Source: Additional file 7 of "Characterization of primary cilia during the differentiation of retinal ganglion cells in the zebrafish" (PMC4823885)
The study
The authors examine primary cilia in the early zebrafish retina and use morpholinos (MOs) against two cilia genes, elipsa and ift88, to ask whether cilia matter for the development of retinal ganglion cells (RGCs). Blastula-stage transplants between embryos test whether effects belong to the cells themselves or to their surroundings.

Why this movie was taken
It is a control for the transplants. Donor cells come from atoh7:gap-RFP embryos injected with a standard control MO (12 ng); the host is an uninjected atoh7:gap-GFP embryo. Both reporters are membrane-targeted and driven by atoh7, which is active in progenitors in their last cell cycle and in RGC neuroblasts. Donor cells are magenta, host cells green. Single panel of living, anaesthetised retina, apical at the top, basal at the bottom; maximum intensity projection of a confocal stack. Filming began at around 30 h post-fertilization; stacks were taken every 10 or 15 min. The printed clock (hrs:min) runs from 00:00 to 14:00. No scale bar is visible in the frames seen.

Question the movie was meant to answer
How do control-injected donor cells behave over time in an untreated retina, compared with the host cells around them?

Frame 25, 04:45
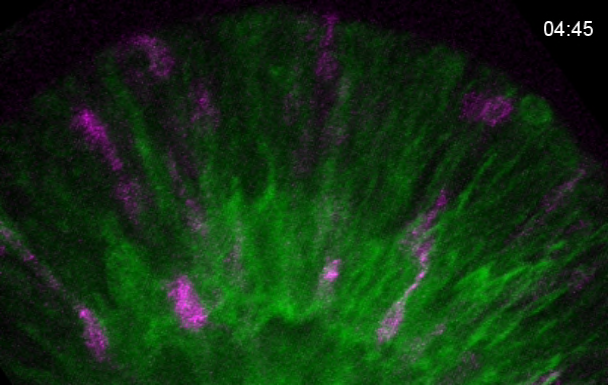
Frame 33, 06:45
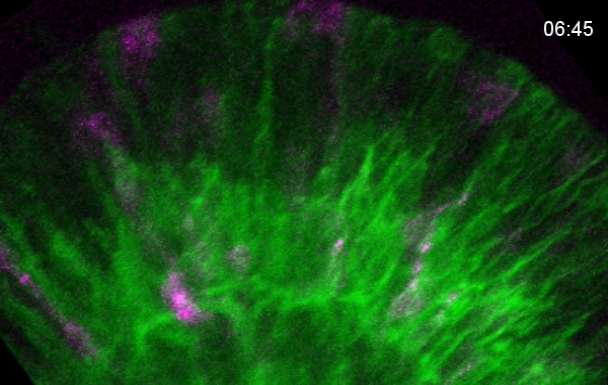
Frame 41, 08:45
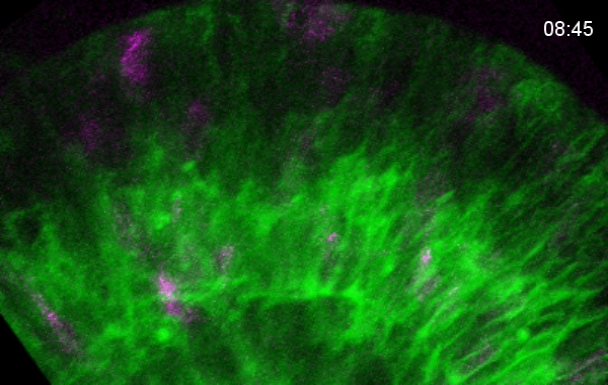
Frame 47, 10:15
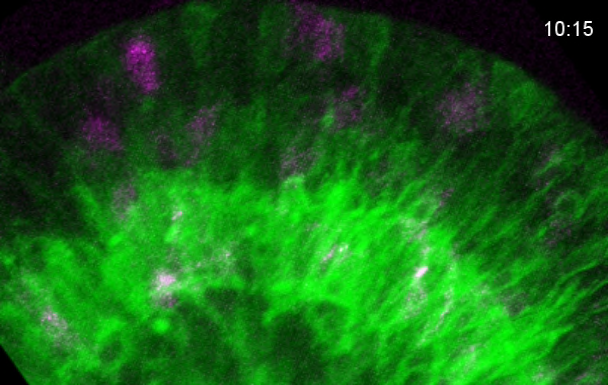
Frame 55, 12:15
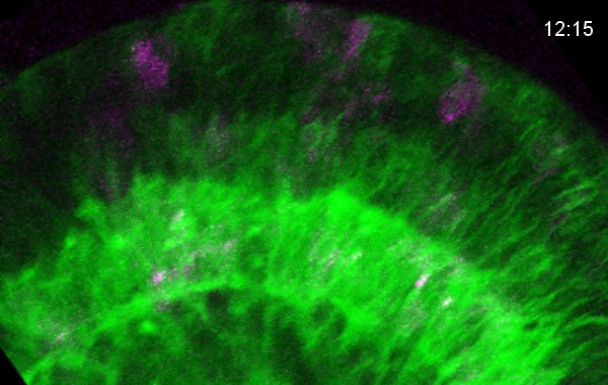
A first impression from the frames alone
A bright membrane focus at the apical pole persists for hours after withdrawal in several RGCs, and the later side-arms start there. Seen: in the second neuroblast a swelling on the shortening process ends as a bright focus on the apical pole of the soma (07:45) and is still there when a sideways arm forms (13:30 to 14:00). The axon-bearing cell has a similar focus from about 03:30, and a comparable spot recurs near the dimmer cell (05:15, 07:00, 07:45, 10:45, 12:15). Known: the tip of the RGC apical process carries the centrosome and primary cilium. Inference: the focus may be the retracted apical domain (cilium base, ciliary pocket or pericentrosomal endosomes), kept as a polarity landmark for the first dendrite. A Golgi or recycling-endosome pool of the membrane reporter could look the same, and identity of the third spot over time is uncertain.

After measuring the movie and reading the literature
Bright spot where young neurons sprout dendrites
In a few young zebrafish retinal neurons a bright patch of membrane marker stays for hours on the side of the cell body where dendrite-like arms later appear, usually beside the cilium; what the patch is made of was not tested.

The identity of the spot and its role could not be tested: no Golgi, endosome or centrosome marker was imaged, single sections are unavailable, and the cilia-depleted donor movie was inconclusive.

A retinal ganglion cell withdraws its apical process, sends an axon basally and then makes dendrites apically. The first reader saw a bright membrane spot left at the apical pole in three donor cells, and proposed that it is the old apical domain kept as a landmark.

The spot is real in two of the three. In the central and right cells it stands 2.75 and 2.65 times above its surroundings for about ten hours, against 1.5-1.9 for the brightest points of six other donor bodies, one of which partly overlaps. Host GFP shows no matching spot. In the right cell it arrives with the shortening process. Later arms leave the spot in both cells, judged by eye in projection. The third cell's track fails at frames 34-41 and after about 59. A fourth, very bright withdrawn cell shows no measurable spot over frames 22-53, so the feature is not shown in every cell.

One cell each in Additional files 4 and 5 shows it by measurement. One in control file 6 shows it by eye but fails the ring measurement. File 8, with cilia-depleted donors, scores higher than file 6 but has no clean focus, so it says nothing about dependence on cilia.

Files 4 and 5 carry the cilium marker Arl13b-GFP. In both cells the focus usually sits beside the cilium, 7.7 and 10 pixels away, about one micrometre; peaks coincide in 0 of 8 and 1 of 37 frames. In file 4 the focus is present in 12 frames without cilium signal above threshold, though weak green lies near it in some. File 5 gives no such frame. The arrow mask may hide some overlap, and before frame 55 in file 5 the patch is not clearly apical.

The best reading, inferred, is an internal membrane pool near the centrosome. A ciliary pocket, or simply the thick base of the old process, remains open. Shared position with new arms is seen; directing them is untested.

The source paper prints the spot in a heat map, Fig. 5D, without discussing it, and says that cilia present at onset lie at the dendrite base. Earlier papers put the centrosome at this pole; a 2010 study asked for live imaging of the Golgi here; Golgi at dendrite bases is known in other neurons. What is left as new is modest: timing of the membrane focus in two cells here, and its offset from the cilium in two others.

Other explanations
(a) The focus is the cilium itself, about 5-10%: for, same pole and a few near-coincident frames (a check frames 33, 45, 49, 70; a check 1/37); against, usual offset in 2 of 2 cells. (b) Ciliary pocket, folded plasma membrane, or simply the thick base of the retracted process/dendrite, about 20%: for, in the right cell it arrives as a swelling on the process and arms leave it; against, split or arc-shaped patches over the soma in files 4 and 5. Not excluded. (c) Overlap or projection pile-up as general cause, about 5-10%: for, dim bodies overlie the right cell; against, one sparse cell each in files 4 and 5 shows it. Single optical sections were not available. (d) Bleed-through or scaling: rejected for the main movie. A role as a landmark that directs dendrites is untested, neither supported nor refuted.

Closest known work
Nearest: PMC4823885 (source, opened), same reporter, stage and focus visible in Fig. 5C-E; left over: naming, timing and measuring the RFP focus, and its offset from the cilium in 2 cells. PMC1636330 (passages opened): centrosome at the retracting tip, 20/20 RGCs; no membrane focus. PMC3087191 (passages opened): centrosome apical until dendrites form; different marker. PMC2988773 (passages opened): suggests apical Golgi could focus RGC dendrites and calls for time-lapse; no Golgi imaging. PMC11655203 (review, passages opened): Golgi at the primary-dendrite base in pyramidal, granule and Purkinje cells. PMC5653239 (abstract only): centrosome retained while apical/ciliary membranes are shed.

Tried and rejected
GFP bleed-through. Generic brightness maxima: the two secure foci exceed the six comparison bodies in median, but 'midsoma' overlaps. Cilium identity: disfavoured in 2 cells, not excluded. First colocalisation passes were contaminated by arrowheads and window edges; a check masks white pixels, with its own bias against overlap. The peak/median ratio used in files 4 and 5 (20/20 and 37/37 frames >=2) is a maximum in a window, has no comparison cell there, and is not the ring statistic of the main movie. File 6 fails the ring test although it looks clear by eye; file 8 scores higher than file 6, so no cilia dependence, or independence, can be claimed. File 2 clips. Flank-cell identity not secured; left basal soma shows no focus in frames 22-53.

